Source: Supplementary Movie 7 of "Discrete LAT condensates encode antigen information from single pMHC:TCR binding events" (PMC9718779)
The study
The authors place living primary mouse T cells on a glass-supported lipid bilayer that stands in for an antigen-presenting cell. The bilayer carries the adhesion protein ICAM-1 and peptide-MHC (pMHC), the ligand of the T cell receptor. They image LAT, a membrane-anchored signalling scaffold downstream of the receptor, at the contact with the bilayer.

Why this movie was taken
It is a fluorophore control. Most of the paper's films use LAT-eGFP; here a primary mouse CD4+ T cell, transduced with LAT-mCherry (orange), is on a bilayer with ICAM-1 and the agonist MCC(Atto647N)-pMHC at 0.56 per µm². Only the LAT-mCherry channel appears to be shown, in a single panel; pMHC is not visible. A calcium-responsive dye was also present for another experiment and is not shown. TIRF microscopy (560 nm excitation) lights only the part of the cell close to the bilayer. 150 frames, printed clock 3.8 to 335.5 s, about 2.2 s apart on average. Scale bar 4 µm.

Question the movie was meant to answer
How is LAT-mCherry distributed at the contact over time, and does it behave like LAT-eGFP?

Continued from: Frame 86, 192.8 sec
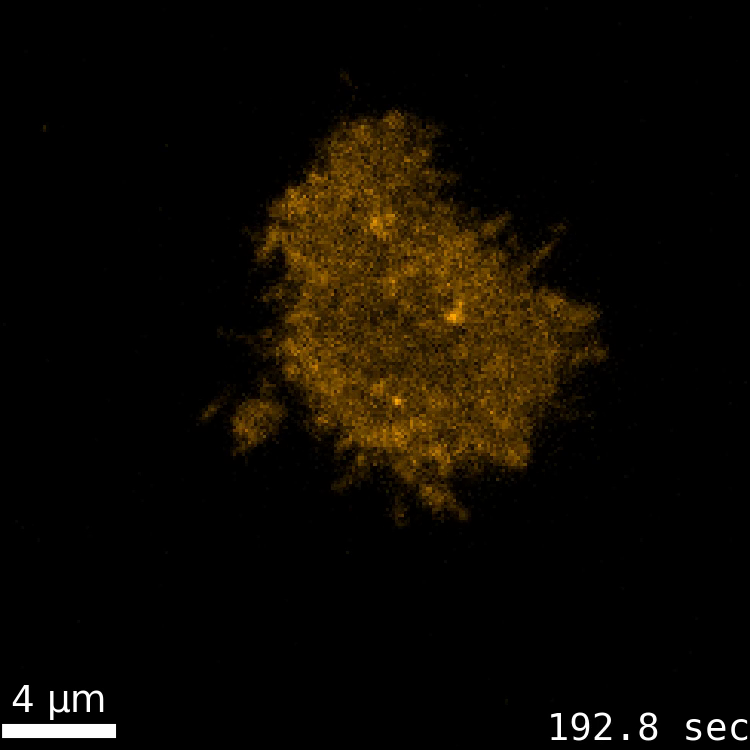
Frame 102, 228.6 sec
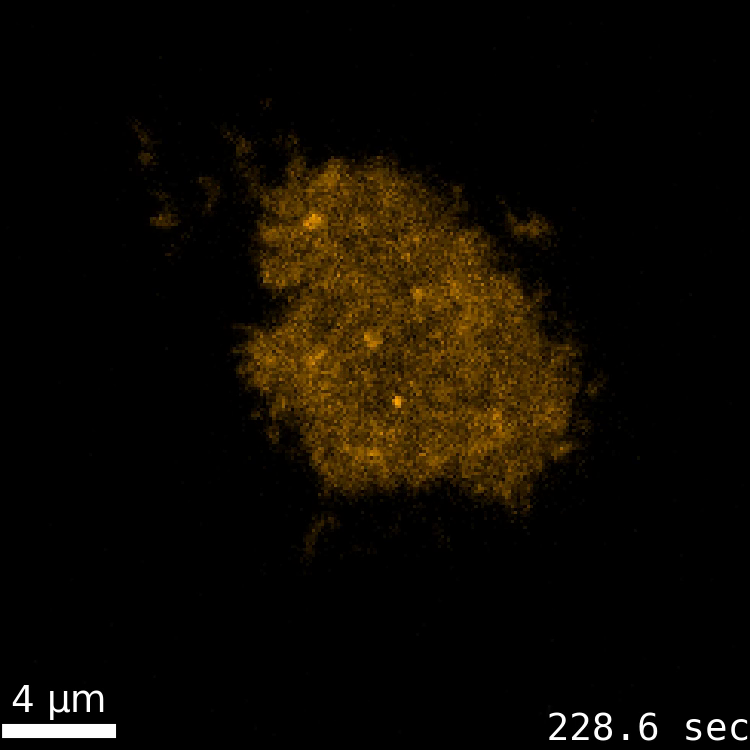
The T cell keeps searching with short-lived protrusions, while most LAT assemblies disperse and others appear elsewhere. The right flank lobe extended about 1 µm by 199.5 s and was gone by 210.6 s. Meanwhile an upper-left lobe reached about 3 µm outward, then drew back, leaving disconnected patches; its tip is probably lifting beyond TIRF reach between remaining contacts. The upper end also retreated about 1.5 µm.

The uppermost LAT spot faded by 210.6 s. The flank spot compacted, then was lost by 217.5 s with almost no drift, and small spots near the left flank came and went. LAT was nearly diffuse around 220 s, yet the membrane signal there held, which weakens local lifting as the explanation. By 228.6 s LAT had gathered behind the withdrawn lobe and near the centre, as new assemblies or docked vesicles. The sharp point still shining in the lower half is the one that lay on bare bilayer at the start, so it should not be counted with them.

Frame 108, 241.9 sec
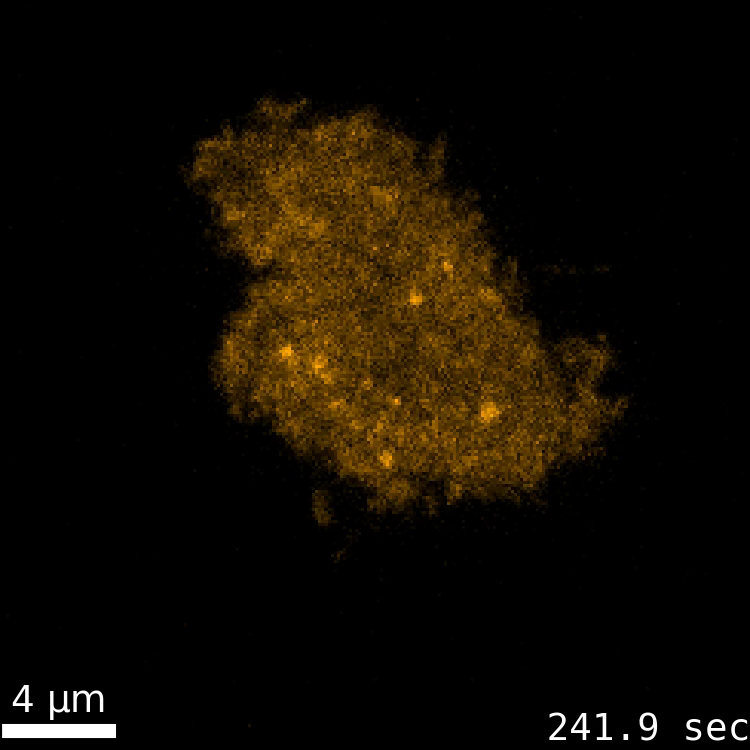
The T cell is forming a new set of LAT assemblies while it spreads toward both ends. The upper-left lobe, which had been drawing back, re-extended about 2 µm as a broad sheet, at roughly 0.2 µm/s before slowing, while its outlying patches shrank or were absorbed. Actin growth probably resumed there. At the opposite end a smaller lobe advanced late, its dim centre suggesting arched membrane.

LAT behind the upper-left lobe broadened by about 233 s, then dispersed in place, and the central spot also faded. Meanwhile a lower-right spot grew from a faint patch, peaking around 235–237 s and persisting slightly dimmer with little drift. Another spot above centre brightened in place, dipped at 239.6 s and recovered. LAT in the left flank shifted from haze to two compact spots. Progressive brightening suits local LAT crosslinking more than abrupt vesicle arrival, though gradual vesicle approach remains possible.

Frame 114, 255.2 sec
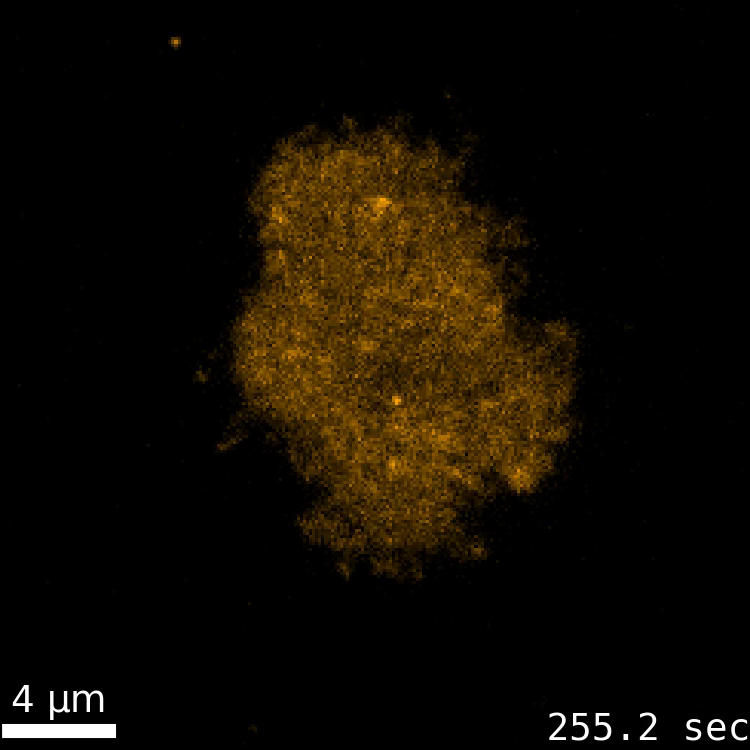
The T cell has swapped fronts again while most of its recent LAT assemblies disperse. The lower end pushed out about 2 µm at roughly 0.2 µm/s, absorbing or touching down over the patches ahead of it. Meanwhile the upper-left lobe drew back about 2 µm, the right flank retreated 1.5 µm or more, and a cleft opened beside the new lobe. Actin growth has probably shifted to the lower end, with myosin drawing in the others.

The left-flank pair and the two spots above centre faded mostly by 248.5 s. The lower-right spot dimmed, partly recovered, then was lost by 255.2 s. Diffuse LAT-mCherry persisted at those sites, so LAT disassembly or vesicle departure fits better than membrane lifting. A spot behind the retreating upper margin instead condensed from haze, peaking around 252.9 s with little drift, which suits a new assembly and argues against cell-wide loss of signalling. The bright patch at the shrinking right flank is probably bunched membrane. The tiny spot remains fixed.

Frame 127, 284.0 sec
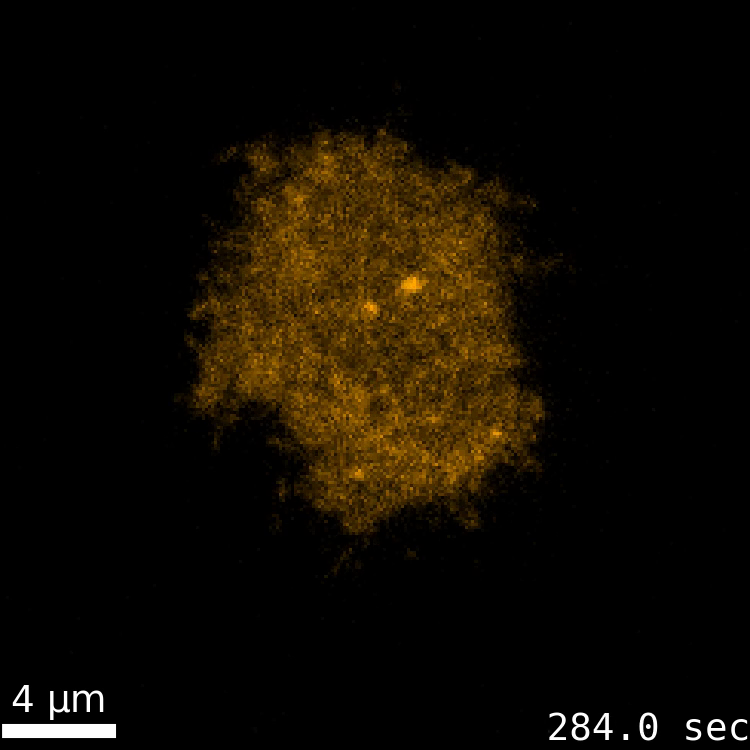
The T cell is building two LAT assemblies near its centre while its margins keep trading places. The spot behind the upper margin stretched, flickered and was fading by 268.5 s. A brighter one emerged about 2 µm away from about 262–266 s, while the older spot was still visible, so it is probably a new assembly and not the same vesicle relocated. It has since grown brighter and larger, drifting only about 0.3 µm. A fainter neighbour became compact while moving about 0.6 µm, bringing the two closer together. Persistence with slow drift suits LAT crosslinking coupled to cortical flow, but clustered vesicles remain possible.

The left flank advanced about 2 µm by 270.7 s, then held as the notch above it filled. The lower end crept out about 2 µm more until 270.7 s, then thinned into a tail and withdrew about 3 µm, leaving fibres, probably by myosin contraction. The footprint is rounder, but earlier pauses like this reversed.

The tiny fixed point keeps blinking in place, as stuck material on the bilayer would.

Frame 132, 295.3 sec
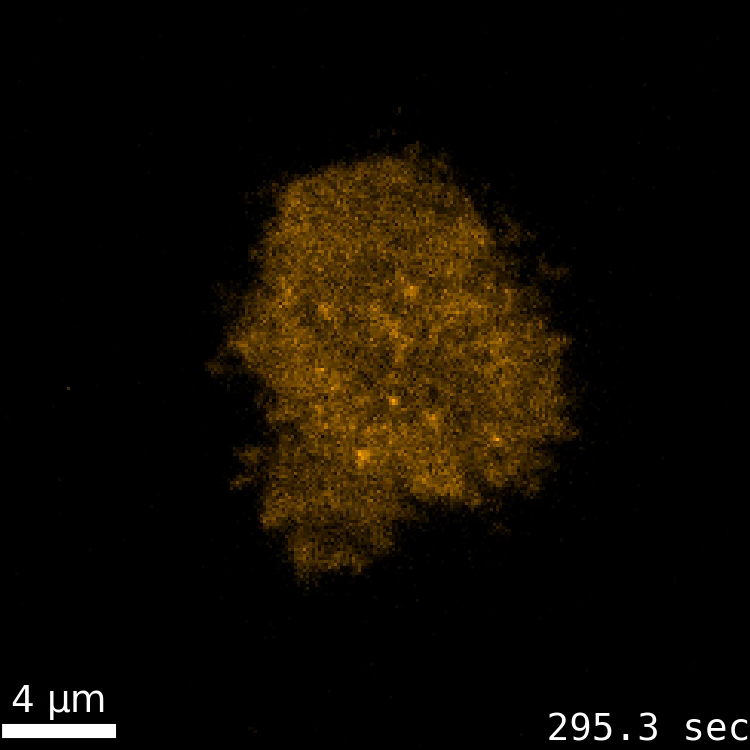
The T cell is losing its two central LAT assemblies while it repolarises, so the rounder shape was another brief pause. The pair never merged. The fainter spot stretched at 288.6 s and was lost by 293.0 s, while its brighter neighbour dimmed gradually with only about 0.2 µm of drift, roughly 30 s after it was first seen. Diffuse LAT-mCherry remains around them, which fits dephosphorylation overtaking crosslinking better than membrane lifting, though vesicle departure remains possible.

The lower end has pushed out nearly 2 µm, most abruptly between 288.6 and 290.8 s where fine fibres already projected, so membrane touchdown probably added to actin growth. The right flank also advanced 1–2 µm as the left flank and upper-left margin withdrew, probably under myosin contraction.

Behind the lower lobe, a LAT spot flickered while moving about 0.6 µm inward, consistent with coupling to retrograde flow. The small point that relit nearer the centre by 293.0 s is the bilayer-stuck one and no new assembly.

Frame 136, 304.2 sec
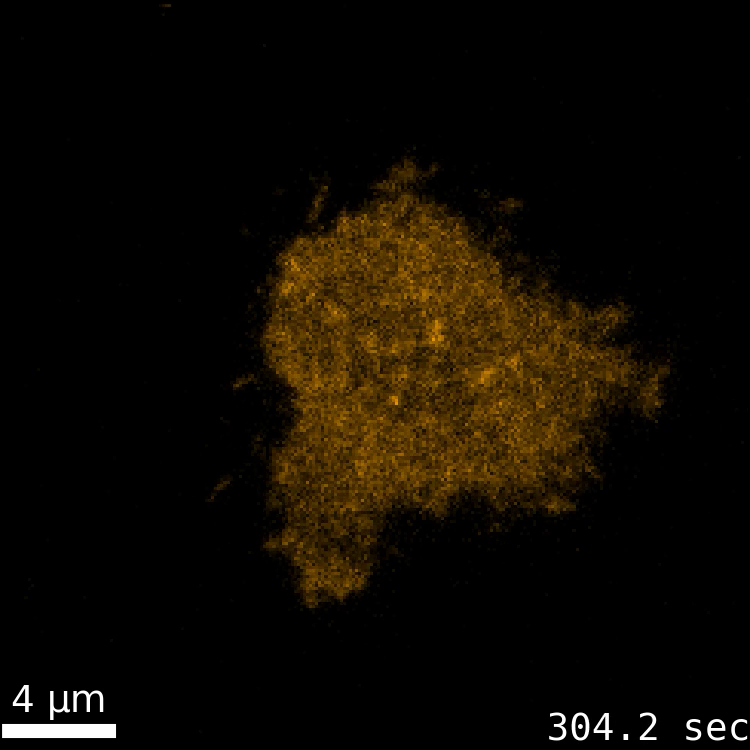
The T cell has swung its front to the right flank, which advanced about 3 µm, slowly until 299.7 s and faster afterwards, then split into ragged fingers. The lower end crept out only about 1 µm more. The upper and left margins drew back 1 to 2 µm, stranding fine fibres that LFA-1 probably still anchors to ICAM-1. Redirected actin growth and myosin contraction would explain this swap.

LAT-mCherry enters the new lobe diffusely while its assemblies turn over behind it. The spot behind the lower lobe dropped sharply by 297.5 s, as abruptly as a departing vesicle might. The fading central spot also went, and another emerged about 1.7 µm away, peaked around 299.7–301.9 s with under 0.2 µm of drift, then stretched and dimmed. That suits a new short-lived assembly, though a moving vesicle could look alike. Two small spots nearer the new front blurred into a streak. A left-side spot drifted about 0.4 µm inward over the same seconds, so cortical flow does not carry all LAT equally.

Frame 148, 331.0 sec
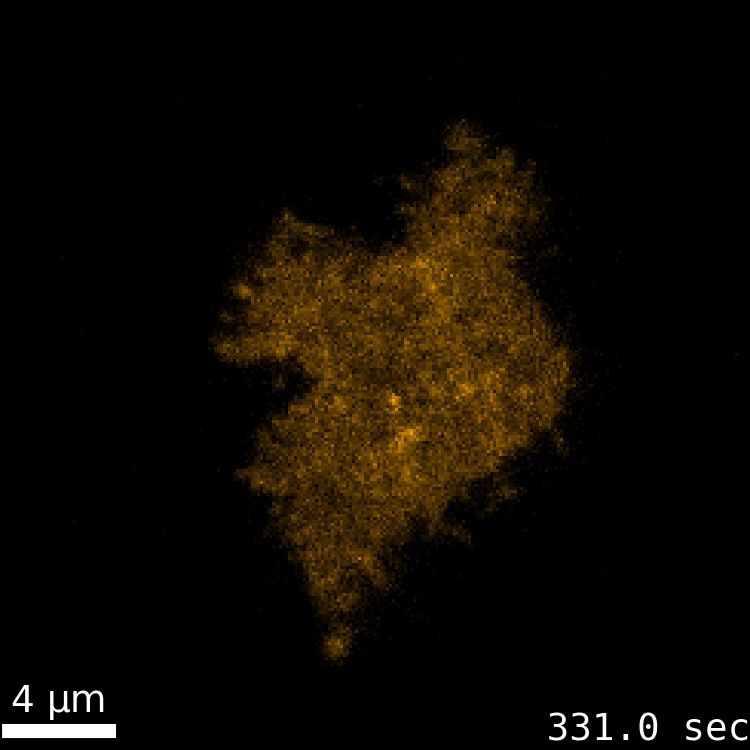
The T cell has abandoned the right-flank front. That flank crept about 1 µm farther until 317.7 s, then retreated more than 4 µm, mostly after 322.1 s. As it withdrew, the upper end advanced about 2.5 µm at roughly 0.3 µm/s and an upper-left lobe spread outward. This timing suggests myosin contraction with actin growth redirected to those lobes. The lower end extended about 2 µm, nearly losing TIRF contact at its neck around 313–318 s before reconnecting, probably membrane arching and settling.

LAT-mCherry remains mostly diffuse. Near the lower centre, haze condensed into a spot by about 322 s that dipped, peaked near 329 s and then elongated, with little drift, suggesting a new, loose assembly. The bilayer-stuck point about 1.4 µm from it has kept its place throughout this reshaping, as expected of something not attached to the cell. The upper central spots flickered and were weak by 331.0 s, as repeated LAT assembly or vesicles near the membrane could do.

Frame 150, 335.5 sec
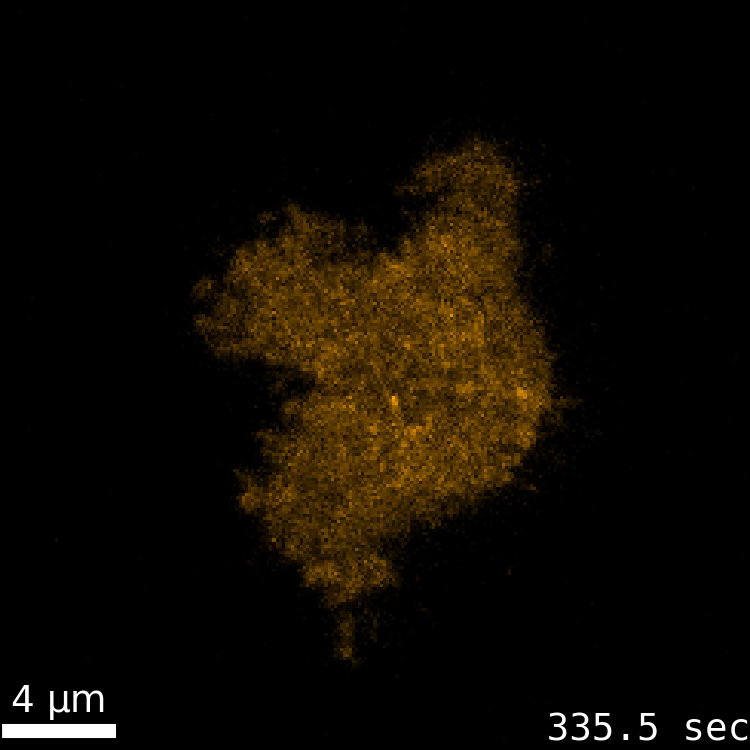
The T cell ends the recording still repolarising, with its upper-left lobe spreading about 0.8 µm outward as the right flank draws in by about the same amount and leaves a fibre. The upper end has lost roughly 0.6 µm and rounded off. The lower end's neck lost TIRF contact by 333.3 s while its tip stayed put, probably LFA-1-anchored membrane being stretched as myosin pulls the body away.

LAT-mCherry is mostly diffuse. The elongated central assembly has dispersed into haze, while the sharp bilayer-stuck point beside it still flickers in place. A spot near the right flank brightened without moving as the margin approached it, suggesting a new assembly, though bunched membrane is possible.

Across the movie, LAT-mCherry formed discrete, short-lived spots within a diffuse pool, so the tag permits local gathering. Tying spots to bound receptors needs the pMHC channel, and equivalence to LAT-eGFP needs those films.

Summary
The T cell gripped its mock antigen-presenting surface through LFA-1 and ICAM-1 and kept changing shape on it, while LAT repeatedly gathered into small spots and dispersed. At 3.8 s its contact was small and polarised, with LAT nearly uniform. It spread to roughly 130 µm² by 50 s. Two spots brightened and enlarged to become the most prominent of the movie (59.4 s); one was gone by about 93 s, the other halved by then and was lost near 110 s. Mostly weaker spots followed, lasting from a few seconds to about 50 s, some drifting slowly inward (121–304 s). From other work, receptor-activated ZAP-70 phosphorylates LAT, adaptors crosslink it, and phosphatases oppose this; that balance probably explains the turnover, though vesicles can look alike. The cell kept swapping fronts to 335.5 s, probably through shifting actin growth and myosin contraction, yet after 50 s the centre of its footprint moved only about 2 µm overall. One tiny blinking point, already lit on bare bilayer at 3.8 s, is probably stuck material and not LAT assembly.

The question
The movie answers partly. It shows the distribution clearly: most LAT-mCherry stays diffuse across the contact, including new protrusions (159.4, 255.2 and 335.5 s), with a few discrete, transient spots at any moment. The best are the two at 59.4 s, which brightened over several frames with little drift and later faded while diffuse signal persisted. LAT-mCherry can therefore gather locally and disperse. Set beside the paper's LAT-eGFP cell on a similarly sparse bilayer (0.43 per µm²), it looks alike: a diffuse pool, a handful of bright spots lasting up to tens of seconds, and a margin that keeps changing. That is a likeness by eye between single cells, not proof of equal spot number, brightness or lifetime. With pMHC hidden, no spot here can be tied to a bound receptor.

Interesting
First, LAT spots were brightest around 45–75 s and generally weaker later. Signalling may adapt, or early engagements may simply have been stronger. Diffuse LAT-mCherry stayed about level throughout, so bleaching is an unlikely cause. The trend is moderately clear, its cause uncertain. Test by imaging many cells aligned to landing, with labelled phospho-LAT binders.

Second, the cell kept repolarising for over five minutes but hardly travelled. Primary T cells responding to chemokine crawl at about 13 µm per minute (PMC2845813), though in a different assay. Sparse ligand may be enough to stop net migration yet too weak to quiet the margin, or this cell may be poorly motile anyway. The lack of travel is measured; its link to signalling is a guess. Test by varying pMHC density, including none, while recording calcium, shape and displacement.

Third, the spots differed in motion: several drifted inward at up to about 0.04 µm/s while others barely moved, and some vanished within a frame. This may reflect different coupling to actin flow, or vesicles mixed with plasma-membrane assemblies; other work finds LAT vesicles arriving after plasma-membrane LAT clusters form (PMC5964120). I am fairly sure of the differences, not of their cause. Test with F-actin, vesicle and pMHC co-imaging, plus an actin inhibitor.

